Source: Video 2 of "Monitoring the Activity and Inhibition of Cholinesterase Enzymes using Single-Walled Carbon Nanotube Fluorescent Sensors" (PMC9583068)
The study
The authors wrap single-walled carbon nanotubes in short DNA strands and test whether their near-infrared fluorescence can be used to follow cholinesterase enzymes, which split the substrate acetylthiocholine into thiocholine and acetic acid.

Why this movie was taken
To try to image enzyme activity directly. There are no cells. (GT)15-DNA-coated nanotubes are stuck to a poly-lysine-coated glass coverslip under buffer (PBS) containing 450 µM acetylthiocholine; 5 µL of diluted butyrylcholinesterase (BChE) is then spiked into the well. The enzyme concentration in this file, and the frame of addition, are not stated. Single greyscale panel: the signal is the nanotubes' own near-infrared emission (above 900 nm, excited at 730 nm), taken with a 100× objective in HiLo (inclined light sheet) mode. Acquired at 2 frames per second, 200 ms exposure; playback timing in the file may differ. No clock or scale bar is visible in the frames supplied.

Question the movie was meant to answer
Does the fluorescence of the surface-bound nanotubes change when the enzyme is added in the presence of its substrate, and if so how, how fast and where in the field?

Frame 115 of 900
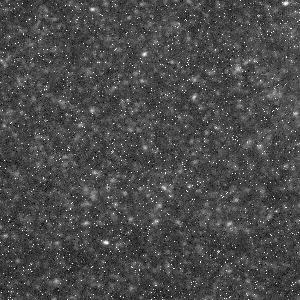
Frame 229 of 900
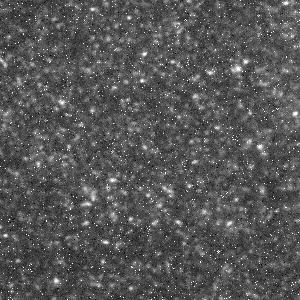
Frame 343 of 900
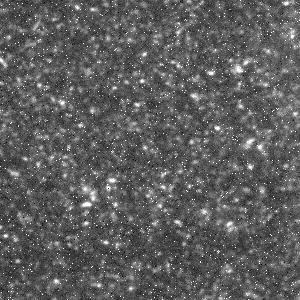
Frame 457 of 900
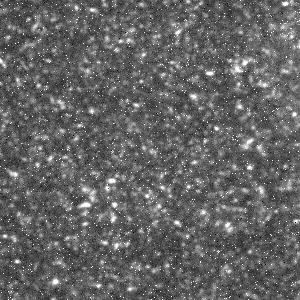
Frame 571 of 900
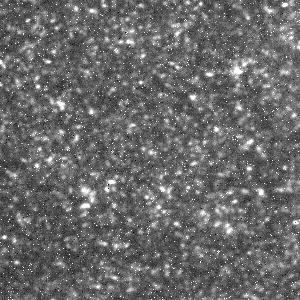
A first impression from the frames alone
The rise is a fast phase followed by a long, nearly linear phase that ends rather abruptly. The noted means show that the summary's 'ever more slowly' is not accurate. The rise averages about 0.4 points per frame from onset to frame 115 and 0.17 to frame 229. It then stays near 0.09, 0.09 and 0.08 points per frame over three successive intervals (229-571), slows to about 0.035 (571-685), creeps up to about frame 720 and is flat afterwards. A sensor with one affinity, filling smoothly, should curve continuously, not hold a steady slope for about 340 frames. Possible causes (inference): two classes of responsive site, one easily relieved and one slow, such as DNA rearrangement; a local excess of enzyme that later mixes away, followed by steady zero-order turnover at substrate well above Km; or slow focus drift adding a linear term. A steady slope with a late break would fit zero-order turnover up to substrate exhaustion, but that conflicts with a sensor saturating at tens of micromolar thiocholine. Display clipping and noise in interval means limit confidence.

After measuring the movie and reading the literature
Nanotube glow rises fast, then slowly levels off
After enzyme is added the nanotubes' overall glow climbs quickly, then slowly for about ten minutes, then goes flat; two time scales describe it better than one, but a truly straight phase and a single sudden end across the field are not established, and the paper already plots this curve.

What cannot be tested comes first. There is one enzyme movie, no enzyme-free control and no independent measure of thiocholine, so the cause of the curve's shape remains inference.

When butyrylcholinesterase meets acetylthiocholine above a carpet of DNA-wrapped nanotubes, thiocholine accumulates and the nanotubes brighten. The first reader described a fast phase, a steady phase of about 340 frames and an abrupt end.

The overall course is real. The field mean rises from about 63 to about 109 grey levels, starting around frames 50-62 and flat from about 720. The reader's slopes are mostly 1.5-1.9 times too large; I find 0.21, then 0.057, 0.049, 0.042 and 0.027 grey levels per frame, a progressive decline.

Part of the claim survives. On frames up to 715, two time scales clearly beat one: burst-plus-line and two exponentials tie, and both beat a hyperbola, a power law and one exponential; 13 of 16 tiles prefer burst-plus-line to the hyperbola. Because a line and a gently curving second exponential tie, true straightness is not shown, and over 229-685 the trace bends.

The abrupt end is mixed. A stop near frame 717 wins on the whole mean, beyond a resampled null, and 9 of 16 tiles exceed their own null for having some stop. But the stops scatter from 600 to 859 and only 4 of 16 lie within 30 frames of 717. Tiles wobble independently from about frame 300, overlapping a 1.5-2 pixel drift. One field-wide event is not established.

The reader's premise that the sensor saturates at tens of micromolar is wrong: its bulk response keeps rising to 1 mM. Feeding nominal turnover through that response gives roughly the right size later on, but overshoots early, 0.32-0.34 against 0.21 at frame 120. Some delay, such as mixing of the spiked enzyme, must be added. My preferred account, broad sub-linear sensing plus mixing, is therefore only about 45% likely. Slow mixing alone, slow sensor rearrangement and exhaustion remain; the nominal dose argues against exhaustion, but Fig. 2B suggests the nominal units may understate turnover. Directly added thiocholine is answered within about 50 frames with no slow upward phase, against an inherently slow sensor at high concentration.

The paper already plots this curve as the 10 U/L trace of Fig. 6B, about one second per file frame, without discussing phases. Read by eye, its 1 U/L trace lags equal signal only about 1.3-1.5-fold rather than ten-fold; single traces and uncertain dosing leave that open.

Verdict: a real, largely ordinary progress curve already in print. Two time scales are supported in this one field; straightness, a synchronous stop and any mechanism are not.

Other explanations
1. Slow mixing or local enzyme excess as the main cause (about 20%): 5 uL spiked into 300 uL, no mixing step described. Fig. 6B by eye: the 10 and 1 U/L traces reach 0.30, 0.50, 0.64 at post-addition times only about 1.3-1.5-fold apart, not 10-fold. Against: early rise nearly synchronous in 16 tiles, though one small field cannot show a millimetre gradient. Single traces.
2. Two site classes or slow DNA-corona rearrangement (about 15%): two time scales do fit. Against: direct 450 uM thiocholine is answered in about 40-50 frames with no slow upward phase. Not excluded at low thiocholine.
3. Substrate exhaustion setting the end (about 10%): on the nominal dose only about 110 of 450 uM is converted by frame 717, and dF/F 0.76 is below the 1.03 given by 450 uM thiocholine on another coverslip. But the dose argument is weak: Fig. 2B half-response at about 0.04 U/L after 1 h in 100 uM substrate would be only about 2.6 uM nominally, so true turnover may be higher.
4. Slow focus or position drift as the late term (about 5% for the mean; likely for regional wobble): spot width hardly changes, but tiles diverge after about frame 300 as position shifts.
5. Sensor ceiling or BChE burst hysteresis (about 5% together): hysteresis is known with other BChE substrates; nothing here isolates either.

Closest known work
Nearest: PMC9583068 (opened; source paper), whose Fig. 6B plots the same full-field curve; what is left as new is only that two time scales fit better than one, plus the weak dose scaling between its own traces, neither remarked on in the passages read. PMC11129355 (opened at its cholinesterase passages): review restating this sensor; passages seen do not analyse this curve. PMC12108978 (opened): review of unusual enzyme progress curves; burst then linear segment is a known form, and BChE bursts occur with other substrates; it does not concern nanotube sensors. PMC11124411 (opening only): long BChE burst with mirabegron. PMC13262247 (opening only): single-nanosensor response and recovery, not enzyme driven.

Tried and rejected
One exponential, hyperbola and power law: rejected by BIC on frames up to 715. Sub-linear calibration with nominal turnover alone: rejected by its early misfit. Depletion read through a sub-linear sensor, with or without loss: loses to burst-line-stop on the whole mean. A single field-wide stop at frame 717: not accepted, since only 4 of 16 tiles agree within 30 frames, but not excluded either, since 9 of 16 tiles exceed the null for having some stop and the spot mean prefers a stop near 715 (rmse 1.366 against 1.640-2.264 for smooth models). Clipping, hot pixels and repeated frames rejected as causes. A first drift script failed and was redone. Figure readings are by eye. My earlier view that one smooth curve suffices was withdrawn after a check.

